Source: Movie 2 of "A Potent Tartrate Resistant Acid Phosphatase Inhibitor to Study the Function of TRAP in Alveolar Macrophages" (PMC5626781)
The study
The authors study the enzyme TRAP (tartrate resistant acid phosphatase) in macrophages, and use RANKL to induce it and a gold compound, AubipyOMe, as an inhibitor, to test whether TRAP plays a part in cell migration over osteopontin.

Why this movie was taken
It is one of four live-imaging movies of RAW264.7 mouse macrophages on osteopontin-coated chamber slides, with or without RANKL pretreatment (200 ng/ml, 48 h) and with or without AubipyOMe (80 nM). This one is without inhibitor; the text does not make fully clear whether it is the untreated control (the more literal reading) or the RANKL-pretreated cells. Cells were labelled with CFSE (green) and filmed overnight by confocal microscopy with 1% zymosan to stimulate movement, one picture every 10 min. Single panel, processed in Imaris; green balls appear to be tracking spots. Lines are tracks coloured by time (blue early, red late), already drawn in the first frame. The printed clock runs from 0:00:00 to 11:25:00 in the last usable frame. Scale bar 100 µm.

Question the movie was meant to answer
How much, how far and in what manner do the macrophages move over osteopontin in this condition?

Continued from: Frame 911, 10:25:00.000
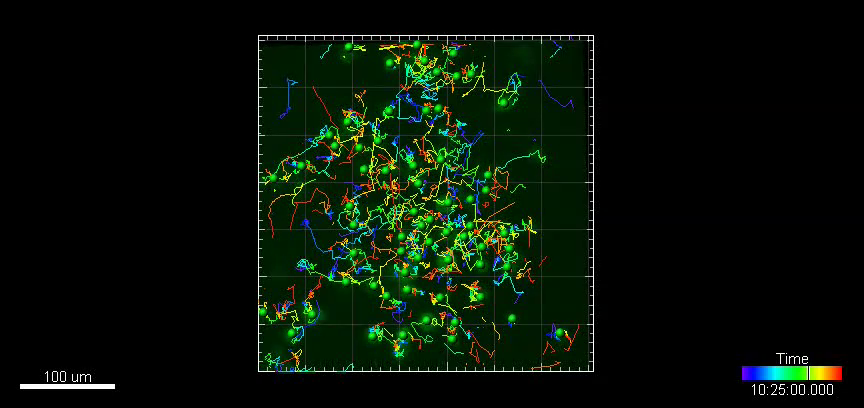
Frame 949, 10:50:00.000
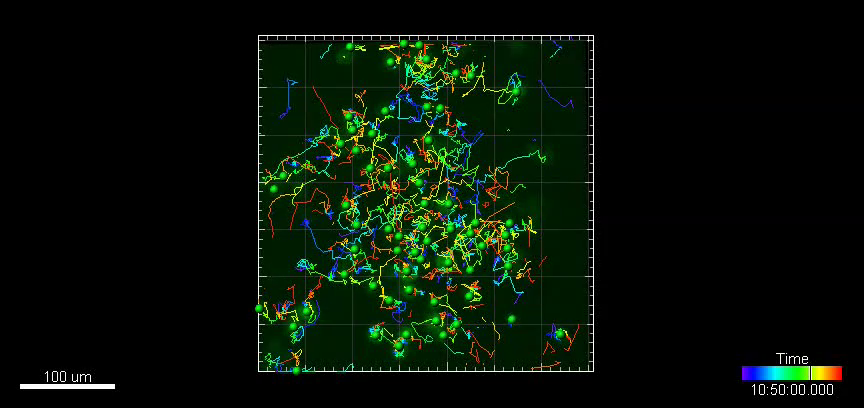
The macrophages still switch gait independently, and the cell near the upper edge on the right has reversed again. It runs about 17 µm back toward the top by 10:30, over 3 µm/min, then stays almost still for twenty minutes. A new front, or a stretched rear let go, could drive so short a run, though detection shifting along the cell may exaggerate it. Two reversals in two hours leave it with much path but little net travel.

In the upper part of the crowd, another cell instead travels about 25 µm toward the top at a fairly steady 1 µm/min, as expected when front advance and rear release stay coupled. The two neighbours that crept inward together have largely stopped, so any shared cue was brief, or their match was coincidence.

Left-flank and right-flank spots flicker on and off, further evidence of unreliable detection. A spot at the bottom border by 10:35 persists, probably an entering cell. Both isolated lower-right cells barely move.

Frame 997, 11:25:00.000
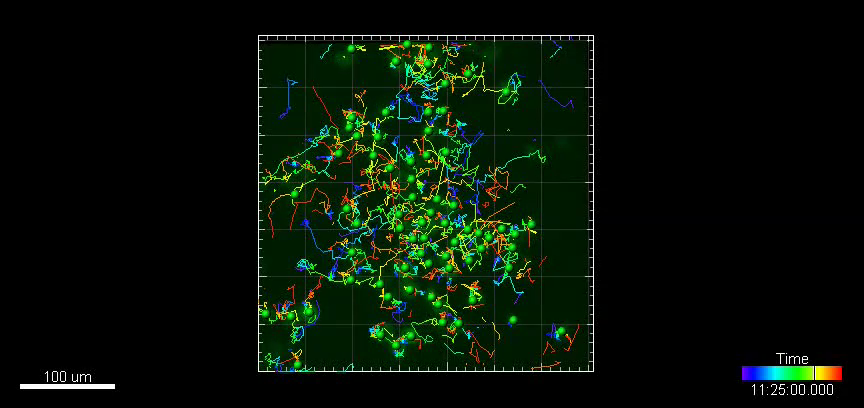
The macrophages end this excerpt faster than in the slow phase between about 2:30 and 5:00, still making short single-cell excursions at a typical pace near 0.24 µm/min. Eleven hours on osteopontin with zymosan have therefore brought a pause and a revival, but neither shared direction nor lasting arrest. On the crowd's right flank, one cell shifts about 20 µm outward between 10:55 and 11:00 (about 4 µm/min), then stays put. A rear snapping free would fit, but crowding makes a swapped identity possible.

On the upper left of the crowd, a cell moves about 14 µm toward the top, mostly by 11:15, at the gentler pace expected of matched front advance and rear release. The twice-reversed cell now creeps about 10 µm inward. A left-flank spot vanishes at 11:00 and one appears at 11:05 about 26 µm inward. It could be one cell running through a detection gap, but another spot had flickered about 15 µm from there earlier, so a second cell is equally possible.

The manner of movement is unchanged throughout, long rests, brief runs and frequent turns, while its tempo varies. Whether TRAP sets that rhythm can only be judged against the inhibitor and RANKL conditions.

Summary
RAW264.7 macrophages crawl by pushing out an actin-driven front, gripping osteopontin through integrins and releasing the rear. TRAP is thought to loosen that grip by dephosphorylating osteopontin, but TRAP, adhesions and zymosan are not visible here. The cells moved individually from the first half hour. Long rests or slow creeping were broken by short runs, usually 1-3 µm/min: about 22 µm in ten minutes by 0:55, some 40 µm by 2:25, and 27 µm around 3:10. The population also changed tempo. Its typical pace fell from about 0.19 µm/min in the first hour to 0.12-0.14 between 2:30 and 5:00, recovered by 5:45, and rose to about 0.22-0.25 from nine hours on. Spots followed through both periods mostly show the rise, as do sparse cells. Individual cells changed gait, from creep to run (6:55) and by gradual fading (8:25), so gait is probably a passing polarity and adhesion state. One cell reversed at about 9:35 and again at 10:30. No division or death was clearly seen; many spots came and went through detection or focus, one leaving a blurred CFSE patch and returning at 6:40.

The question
The movie answers partly. Manner is clearest: mostly single-cell, intermittent, frequently turning movement without a shared heading (0:55, 3:25, 10:50), although re-alignment of the field by up to about 10 µm would hide a slow common drift. Amount is modest: the 37 spots followed for over eight hours covered a median path near 140 µm but ended only about 20 µm from their start, the farthest about 90 µm. These totals are approximate, because tracks break during fast runs (1:35, 4:45), double detection or swapped links distort speeds, and a ten-minute interval would halve rates. The time bar shows that tracks continue beyond 11:25, so later paths were drawn but not observed. The three companion movies, measured the same way, show slower cells and no comparable slowing and revival, but their treatments cannot be assigned with certainty here and they are less crowded. The movie therefore cannot show whether TRAP drives migration or zymosan stimulates it.

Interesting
First, the population slows and then revives to about twice its lowest pace. The change is fairly clear, its cause unknown: handling followed by zymosan uptake, a late TLR-driven rise in Src and motility as known in RAW264.7 cells [PMC4980824], or TRAP gradually altering the coat. Leaving out zymosan, blocking Src, or adding AubipyOMe at five hours would separate these.

Second, reversals and gait switches within one cell suggest that front stability or rear release limits travel more than crawling speed does. I am moderately confident; imaging actin and paxillin in runs and pauses, with and without AubipyOMe, would test this.

Third, the crowd stays densest centrally at 0:00, 6:20 and 11:25 and even tightens slightly, typical neighbour distance falling from about 21 to 19 µm. Limited net travel, cell attraction, patchy osteopontin or changed detection could explain this. Labelling the coating, replating at even density and measuring displacement against local density would separate these.

